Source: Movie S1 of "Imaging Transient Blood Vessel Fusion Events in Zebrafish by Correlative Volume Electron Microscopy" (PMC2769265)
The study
The authors combine live confocal imaging of transgenic zebrafish embryos with volume electron microscopy (FIB/SEM and serial block face SEM), so that a brief event in vessel development seen live can be found again and examined in its tissue surroundings.

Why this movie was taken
It is part of the preliminary live description of vessel growth in the trunk. The embryo is Tg(fli1:EGFP)y1, in which endothelial cells express green fluorescent protein, shown here in white on black; other tissues are unlabelled. Two adjacent intersegmental vessels, which sprout from the dorsal aorta, are filmed; their thin protrusions are called filopodia. Single panel; dorsal is probably up (not labelled). Each frame is a 2D projection of a confocal stack. The methods give 1 µm slice spacing, a stack every 2 min and embryos at 28 hours post fertilisation, but do not tie these values explicitly to this movie. No clock or scale bar is printed.

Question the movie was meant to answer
How do neighbouring endothelial sprouts and their protrusions behave over time, and how does their arrangement relative to each other change, if at all?

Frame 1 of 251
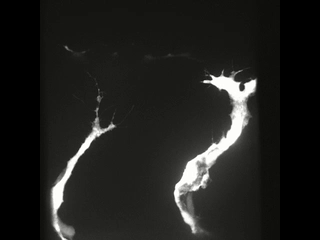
Two intersegmental sprouts are building the trunk's segmental vessels, and they have reached different stages. Each is a short chain of endothelial cells, marked by fli1:EGFP, that has left the dorsal aorta and climbs between the unlabelled somites and the neural tube. From other work, VEGF drives a leading tip cell to extend actin-rich filopodia, while Dll4/Notch signalling keeps the following stalk cells less invasive. At the dorsal side of the neural tube, tip cells normally branch along the body axis and join their neighbours, forming the dorsal longitudinal anastomotic vessel. The movie asks how these two sprouts explore the tissue between them and whether their arrangement changes.

One sprout is still slender and less advanced: its tip cell forks into a beaded dorsal process and a short arm toward its neighbour, both bearing long, fine filopodia. The neighbouring sprout is thicker and has already spread into a T at its dorsal end, with short filopodia along its upper edge and a few on its stalk. Dim patches in its lower stalk could be a forming lumen or thin areas between cells; the projection cannot decide. No contact between the sprouts is visible. The faint strands dorsal to them are probably other fli1-positive cells or processes.

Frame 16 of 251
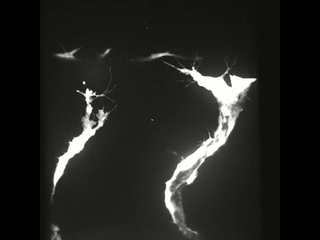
The less advanced sprout is turning exploratory protrusions into cell body. Its stalk first thins and beads, almost to a thread, while endothelial cytoplasm gathers in the two arms and fills the delicate dorsal process. A thick mass then climbs the stalk from below, passes the pinched stretch and reaches the fork, while the dorsal process in turn pinches into beads joined by a thread before it begins to refill. This fits an endothelial cell body moving dorsally along a path its filopodia had already explored, probably driven by actomyosin, although a second cell catching up with the tip, or flow of cytoplasm within one stretched cell, could look similar. The fork hardly advances, and its filopodia are replaced repeatedly, several now pointing toward the neighbour. The gap above the sprout's base does not prove detachment, because the tissue has drifted against the field edge.

The neighbour steadily lengthens its dorsal arm toward this sprout, led by a long filopodium, but the sprouts remain apart. Its dim stalk areas become longer and appear further dorsally, making lumen formation more plausible, though thinning cells remain possible. The dorsal strands are clearer, but overlap with filopodia in projection does not establish contact.

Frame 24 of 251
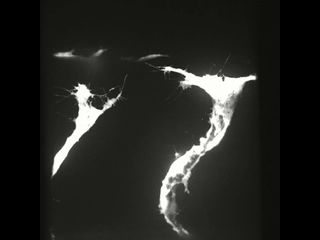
The less advanced sprout is now advancing as a body, moving its bulk into the fork its arms had laid out. The thick mass moves dorsally, gaps between the arms shrink to pinholes and close, and the stalk tapers behind it, strengthening the case for forward movement of a cell body. A long filopodium toward the neighbour persists while endothelial cytoplasm swells along its base, building a thicker arm. This probably reflects stabilised adhesion and actomyosin traction. The dorsal tip broadens and still sends filopodia both ways.

The neighbour extends its dorsal arm beyond the general drift, adds a lower filopodia-bearing process and nearly closes a gap in its T. The space between the sprouts narrows from both sides, with no contact visible.

On its lower stalk, a bulge becomes a ventrally pointing spur as the adjacent dim area opens to background. That weakens the lumen reading here and favours a thin, remodelling cell margin.

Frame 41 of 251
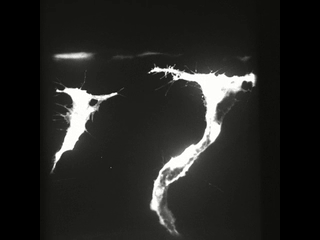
The sprouts probably make their first filopodial contact, and it does not last. Early in the interval, the less advanced sprout's long filopodium and one from the neighbour's dorsal arm form an apparently continuous, wavy strand across the gap. The strand soon disappears, and later filopodia reach out again without clearly joining. The waviness suggests little tension, so adhesion was probably too weak to stabilise; overlap at different depths could look the same in projection.

Meanwhile, the less advanced sprout becomes a T. Filopodia from its dorsal tip bridge to its own arm, the bridge fills with cytoplasm around a shrinking hole, and it becomes a straighter arm toward the neighbour. A second arm extends the opposite way as the stalk's bulk advances dorsally.

The neighbour absorbs its lower process into its dorsal arm, while a large dim pocket opens in its upper stalk. Its ventral spur also merges back, leaving the dim stalk bordered on both sides, so a lumen is again plausible there.

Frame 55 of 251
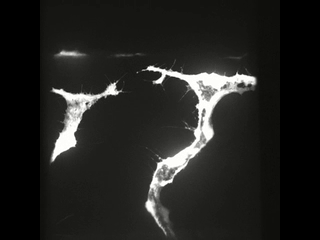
The sprouts probably touch again, and again let go. Near mid-interval a long filopodium from the less advanced sprout meets one from a cluster under the neighbour's dorsal arm, forming a beaded strand that stays continuous for two frames before it parts; overlap at different depths remains possible. The neighbour then turns that same cluster into a short hooked branch, so a protrusion that has touched can thicken even though the contact is lost, although the movie does not show that touching caused it.

The neighbour is probably also extending a lumen up its stalk. A dim core flanked by bright endothelial margins becomes more continuous, and a mottled dim area then opens at the base of its T. This order favours a lumen, but thinning cytoplasm would look similar without a junction or lumen marker. The earlier pocket beside its upper stalk now looks like a thin endothelial sheet instead: it fades to background as its outer edge withdraws, leaving a smooth curve.

The less advanced sprout thins below its fork while bright cytoplasm stays in its lower stalk. The fairly sharp boundary could mark two cells or one unevenly spread cell; dorsal movement of its bulk has paused. Its hole nearly closes, and its arm lengthens against the drift, ending in a bushy tip.

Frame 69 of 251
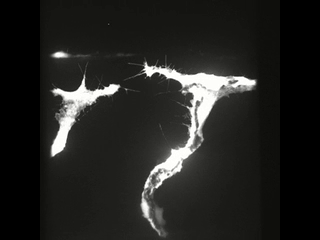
The neighbour is probably moving an endothelial cell body dorsally into its T. The bright bulge on its upper stalk flattens, cytoplasm builds up in the angle beneath the T, turning that edge from concave to nearly straight, and the mottled area at the T's base shrinks and disappears. That weakens the earlier lumen reading there, though a cell overlying it in projection could hide a cavity. The dim slit in the upper stalk fades and returns longer, reaching the T, so it could be a forming lumen or a seam between two elongated cells.

The less advanced sprout probably touches its neighbour once more: early on, a single straight filopodium spans the gap to the neighbour's dorsal arm for one frame, then shortens. It also briefly fills its upper stalk, then thins again below the fork, suggesting reversible redistribution of cytoplasm. A filopodial cluster at the fork becomes a persistent dorsal spike, while its arm toward the neighbour thickens.

The neighbour's hooked branch merges back into its dorsal arm, so thickening did not commit it to a branch. Late on, filopodia from the two arms nearly meet and extend past each other without a visible join, so probing across the gap continues after each failed touch.

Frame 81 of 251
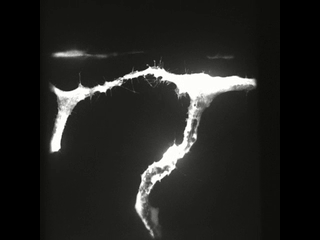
The two sprouts are probably joining, the first step in forming the dorsal longitudinal vessel. Filopodia from the facing arms meet early in the interval, and this time the link is reinforced: the gap narrows to a few fine strands, then endothelial cytoplasm fills in around small openings to leave a continuous, slender bridge. Persistence and thickening make overlap in projection less likely than before. In other zebrafish work, VE-cadherin gathers at such contacts and builds a junction; here neither junctions nor a shared lumen can be seen.

The less advanced sprout's arm becomes slimmer and its stalk narrower and smoother, perhaps stretched by tension through the new link.

The neighbour completes its cell body's move into the T, whose window closes while the upper stalk narrows. The long slit there breaks up and a shorter dim area later reappears, so a stable lumen is doubtful. Beneath its arm, filopodia form a loop that is largely absorbed, and the stalk's long filopodium disappears.

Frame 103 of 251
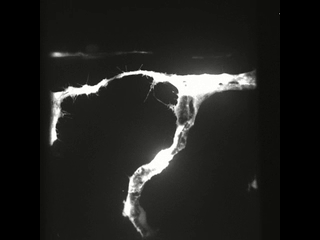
The link between the sprouts is holding and maturing into a continuous strand: the bridge's remaining small openings close, its outline smooths, and it stays unbroken as the tissue drifts. This supports the earlier reading of a stable connection, although a shared lumen is still not visible.

The neighbour keeps probing beneath the bridge. A filopodial tuft under its arm thickens and nearly loops back to the other sprout's arm, then shrinks to a short spur. Later, a fine process appears to join that spur to the upper stalk, perhaps an overlap in projection. Protrusions beside an established link thus remain reversible.

Just below its T, the neighbour opens several small dim compartments that enlarge into a sharply bounded oval with a bright longitudinal partition. Because the stalk bulges outward there, an inflating cavity is now more plausible than I judged earlier, perhaps from merging vacuoles or fluid entry. A flattened cell remains possible. The bright middle stalk separates this area from the lower dim region, so a continuous lumen is not shown.

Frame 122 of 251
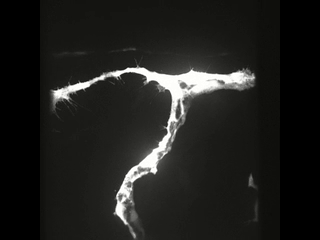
The joined vessel is redistributing endothelial cytoplasm while its link holds. The bridge stays unbroken and thickens near the neighbour's T, whose dense centre opens into small dim windows that partly merge. Cytoplasm has probably moved out along the bridge and down the stalk, although cell thinning or separation within the T could also open these gaps.

In the neighbour's upper stalk, the partition fades to leave one mottled oval, which then narrows to a slit as its margins thicken. This weakens my earlier reading of an inflating cavity. A lumen that opened and collapsed is possible, as reported in other vessels before steady flow, but so is a flattened cell regaining thickness. Further down, small dim pockets extend into the formerly solid middle stalk beside a bright longitudinal strand, suggesting overlapping cells or patchy cavities; a continuous lumen is not shown.

The filopodial loop beneath the arm quickly comes apart. New filopodia probe the same space without lasting contact, so exploration continues after joining. The other sprout's stalk mostly drifts out of view, which is not evidence of regression.

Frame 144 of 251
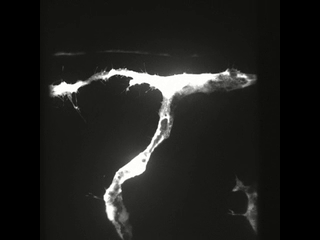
The joined vessel is packing endothelial cytoplasm back into the neighbour's T while its upper stalk thins. The T's windows briefly merge into a triangular gap that narrows and closes, and the mottled web between stalk and far arm retracts. The slit just below the T then fills, but that segment ends narrow and dim. This order fits a cell body moving dorsally, probably by actomyosin contraction, though flow within one elongated cell could look similar. The middle stalk also becomes a dense mass, so most of the pockets I noted there were transient.

A smooth-edged oval opens early in the upper stalk, just below the filling slit, then persists and at times nearly joins a slit below it. Its endurance makes a local cavity more plausible, but a gap between cells remains possible.

The bridge holds, while a filopodia-bearing spur re-forms beneath it and the far arm spreads into a thinner, mottled sheet. Behind the neighbour, another fli1-positive structure, probably the next segmental sprout, had been only a fragment at the field edge. As it drifts further into view it extends two processes toward the neighbour.

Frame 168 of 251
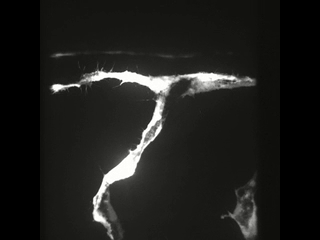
The joined vessel is now spreading endothelial cytoplasm out of the neighbour's T. The far arm's sheet pulls away from the T, first as a notch and then as a deep recess with a ragged edge, leaving mainly a slender strand along the dorsal side. That arm's cell is probably moving away along the body axis, though local thinning could look similar. Meanwhile the segment just below the T refills, so the packing I described earlier was temporary.

Along the bridge, the thick portion advances toward the other sprout faster than the tissue drifts. It ends in a filopodial fringe beside a thin but unbroken link, so a cell is probably sliding along the established connection. The spur beneath briefly forms loops, then shrinks.

The upper stalk's oval persists and lengthens while smaller pockets below come and go. This favours a local cavity, but a continuous lumen is still not shown. The next segmental sprout, entering by drift, fills the space between its two processes with a mottled sheet.

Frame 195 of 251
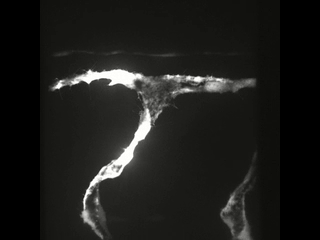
The joined vessel is rearranging its cells at the neighbour's T. The dense body there draws its rear off the T and along the bridge about three times faster than the tissue drifts, leaving a sharp trailing edge. Its front advances only a little beyond the drift, so the body mainly shortens, as a migrating cell does when it pulls in its rear; the formerly thin link ahead also fills out. Behind it, strands cross the far arm's recess and merge into a broad, mottled triangular sheet linking both arms to the stalk. The sheet's filopodia suggest active spreading, probably by a cell extending back from the far arm, although a stalk cell could contribute. So the far arm's withdrawal I described earlier was temporary or local.

The stalk's bulk thins lower down as dense cytoplasm occupies its upper part, consistent with another cell advancing dorsally. The long-lived oval there narrows to a slit, swells again and then closes late, making a stable lumen unlikely, though a cell sliding over it could hide a cavity. The neighbour's small pockets lower down do not form a continuous channel.

The next segmental sprout draws its processes into one tapered dorsal extension, partly revealed by drift.

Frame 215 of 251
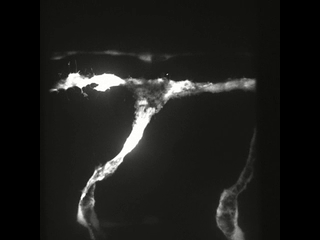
The joined vessel is drawing its dense endothelial cell bodies apart around the neighbour's T, leaving a thin sheet to link them. On the bridge, the dense body keeps sliding away faster than the drift. Its rear tapers to a point, tied to the T by a dim strip along the dorsal edge, while filopodia and ruffled protrusions become more prominent ahead of it. A process beneath it encloses a small hole for most of the interval, which reopens ventrally at the end.

In the upper stalk, dense cytoplasm pushes up and widens early, absorbing a side bulge, then stalls in a ragged front against the sheet. The lower stalk thins and becomes mottled. This strengthens the case for a second cell moving dorsally and meeting another at the T, although flow within one cell remains possible.

Cytoplasm also gathers at the far arm's root as its slit closes, supporting a contribution from that side. The sheet's dimness could mean thin cells or an underlying cavity.

The next sprout rounds its spur into a bulb with a dim, mottled centre, but a lumen is not shown.

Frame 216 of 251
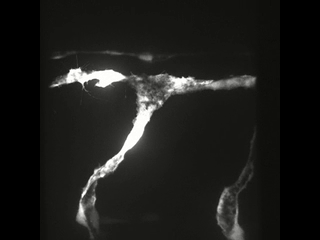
The joined vessel keeps its link over this single step, while endothelial margins around the neighbour's T are remodelled. At the far arm's root, the bright oblique limb running down toward the stalk thins into mottled sheet, so some of the cytoplasm I described gathering there has already spread or withdrawn. The sheet becomes more evenly mottled and its dorsal edge bows outward, consistent with flattening cells, although a cavity beneath them remains possible.

On the bridge, the dense body's pointed rear barely moves along the axis, and its thin tie to the T persists. Beneath it, the reopened hole widens into a smooth bay bordered by a hooked lobe, and the neighbouring clumped process now bears a long, curved filopodium. Its cortex is therefore still actively protruding and retracting.

The T sits slightly more dorsally relative to the strands above; tissue movement could explain this as well as vessel growth. The upper stalk's dense front remains stalled, and the next sprout's bulb is essentially unchanged.

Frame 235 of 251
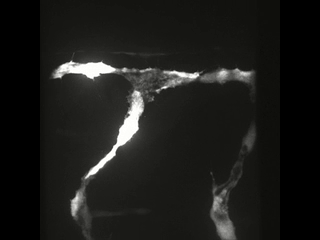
The stalk's dense endothelial cell is probably pulling itself dorsally as a unit. Its ragged front pushes further into the sheet beneath the T and rounds into a smooth dome, so the stall I described was temporary. Its mottled tail compacts early into a solid cord whose end draws dorsally, leaving a sharp step to the dimmer lower stalk. Such a step fits a border between two cells with different fli1:EGFP levels, with the rear contracting.

On the bridge, the dense body quickly absorbs its hooked lobe, closing the bay, and bears fewer filopodia; its sliding has slowed to little more than drift. The far arm's bright root thins into the sheet, leaving bright margins that converge on a sharp boundary with a dimmer segment, probably the next cell. A ventral limb from that segment, revealed by drift, suggests that the next segmental sprout also joins this vessel, though their connection is out of view.

That sprout's bulb narrows as a spur with a filopodium grows from its shoulder, making a stable cavity there unlikely. Dim compartments above it remain separate.

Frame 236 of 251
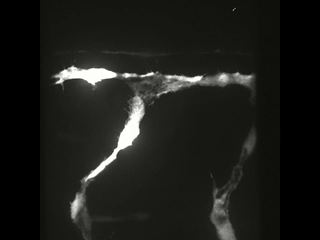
The joined vessel keeps its architecture over this single step, while its endothelial margins reorganise locally. The dorsal strip tying the bridge's dense body to the T becomes brighter and more continuous, and fine filopodia now rise from it. Cytoplasm or membrane is probably gathering along this edge, which would reinforce the link, although the dorsal strands also look brighter, so part of the gain may come from a change in the imaged depth.

The dense body puts out new short filopodia at its leading end, so the quieting I described earlier was brief, but it makes no further advance along the bridge. The stalk's dense cell grows fine protrusions from the flank of its domed front without pushing deeper into the sheet. Just beside that front, the sheet's ragged ventral flap shrinks to a thin process.

The vessel as a whole sits more ventrally relative to the dorsal strands, reversing the shift noted at frame 216. This favours tissue movement over growth as the explanation. The next sprout is largely unchanged.

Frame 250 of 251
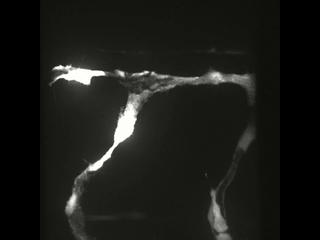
The next segmental sprout is probably opening a lumen. Its separate dim compartments merge into one smooth channel between two thin endothelial walls, running down beside a cell body that condenses into a tapered mass. This changes my earlier reading that they remain separate and is the movie's strongest sign of a lumen, although a very thin cell remains possible. Late on, a dark cleft divides the rounded base of that mass, perhaps a cell border or a recent division.

In the joined vessel, the dense stalk cell keeps drawing its rear dorsally, leaving a longer mottled stretch of stalk. Its dome dims as the sheet's ventral margin merges with it, giving the far arm a smoother link to the stalk.

The bridge's dense body moves again after its pause: its rear draws away from the T faster than the drift, and the strip tying it to the T becomes patchy, so that strip's reinforcement was brief. The body extends a ventral spur with long filopodia, then retracts it, while its leading end opens, closes and reopens a gap. The far arm loses its sharp bright boundary.

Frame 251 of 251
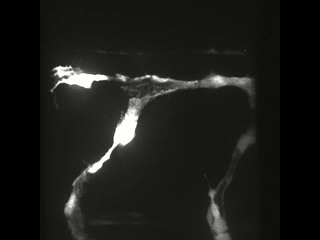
The joined vessel keeps its link in this last step while its two dense endothelial cells continue to reshape. In the stalk, the dense cell's rear rounds into a blunt shoulder that steps abruptly to a thinner tail, as if cytoplasm is being drawn into the body. Actomyosin contraction is a likely cause, but the domed front gains no ground on the sheet. The bridge's dense body frays at its leading end into ragged lobes and a long, ventrally pointing filopodium, so exploration continues well after joining.

The T again sits more ventrally relative to the dorsal strands, consistent with tissue movement. A narrow step reappears across the far arm, so the boundary I described as lost probably remains as a cell border.

The next sprout keeps its channel and basal cleft, although the channel's walls look less distinct dorsally, leaving a lumen probable but unproven. Overall, separate sprouts became one linked vessel whose cells kept rearranging.

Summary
Intersegmental vessels grow as chains of endothelial cells. From other work, VEGF drives tip cells to extend filopodia, and contacting tip cells join to form the dorsal longitudinal anastomotic vessel. Here, two separate fli1:EGFP-positive sprouts, one slender and one already T-shaped, extended arms toward each other (frames 1–69), while cytoplasm filled some filopodial paths and other protrusions were withdrawn. Their filopodia probably touched briefly three times (frames 27, 46–47 and 58), each time separating within a frame or two. A fourth contact at frame 70–71 held and filled with cytoplasm by about frame 81. That strand thickened and held while filopodia continued probing nearby (frames 81–144). Dense endothelial masses, probably cell bodies, then rearranged: one moved along the bridge in steps (frames 144–251), while another advanced up the stalk and drew in its rear (frames 195–251), leaving a thin sheet at the T. Most cavities in the joined vessel were transient. If stacks were 2 min apart, which is not confirmed for this movie, filming lasted about 8.3 h, with joining at roughly 2.3–2.7 h.

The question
The movie answers this partly. It clearly shows that neighbouring sprouts explore with short-lived filopodia, convert some into arms, and change from separate (frames 1 and 55) to linked (frames 81, 103 and 144). Three probable touches failed before one lasted, so touching alone did not commit the sprouts to joining. Filopodia and cell bodies remained mobile afterwards (frames 81–251). A strand that thickened, closed its openings and persisted through drift makes overlap in projection unlikely for the lasting link; it remains possible for the brief ones. Junctions, individual cell borders and a shared lumen are not shown, and drift carried the less advanced sprout's stalk out of view.

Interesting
1. The sprouts made and lost several contacts, and filopodia stayed active after joining. In control embryos of another study, arms stabilised soon after contact and filopodia declined, whereas VE-cadherin knockdown gave repeated touching and detaching (PMC2685470). Repeated touching here may mean that a contact must gather enough adhesion to survive. Confidence is moderate: imaging VE-cadherin at each touch would test it.

2. A dense endothelial mass moved along the bridge after joining: its front spread first (frames 144–168), its rear then caught up (168–195), it moved on (195–215), paused (216–235) and drew in its rear again (235–250). Cells may use a new anastomosis as a track; in zebrafish, endothelial cells move over each other with lamellipodia at their junctions (PMC6119192). Movement beyond drift is fairly certain; whole-cell migration is probable. Nuclear and mosaic membrane labels would separate this from cytoplasmic flow. The stalk's mass also drew in its rear (216–251); contraction there is a guess that myosin imaging could test.

3. The main stalk's oval lasted from about frame 126 to 190, narrowing and swelling before it closed, while the next sprout's compartments merged into a channel by frame 250. Lumens may open and collapse before stabilising. Confidence is low for the oval and moderate for the channel. Junction and apical markers, microangiography and correlated FIB/SEM would distinguish cavities from thin cells.

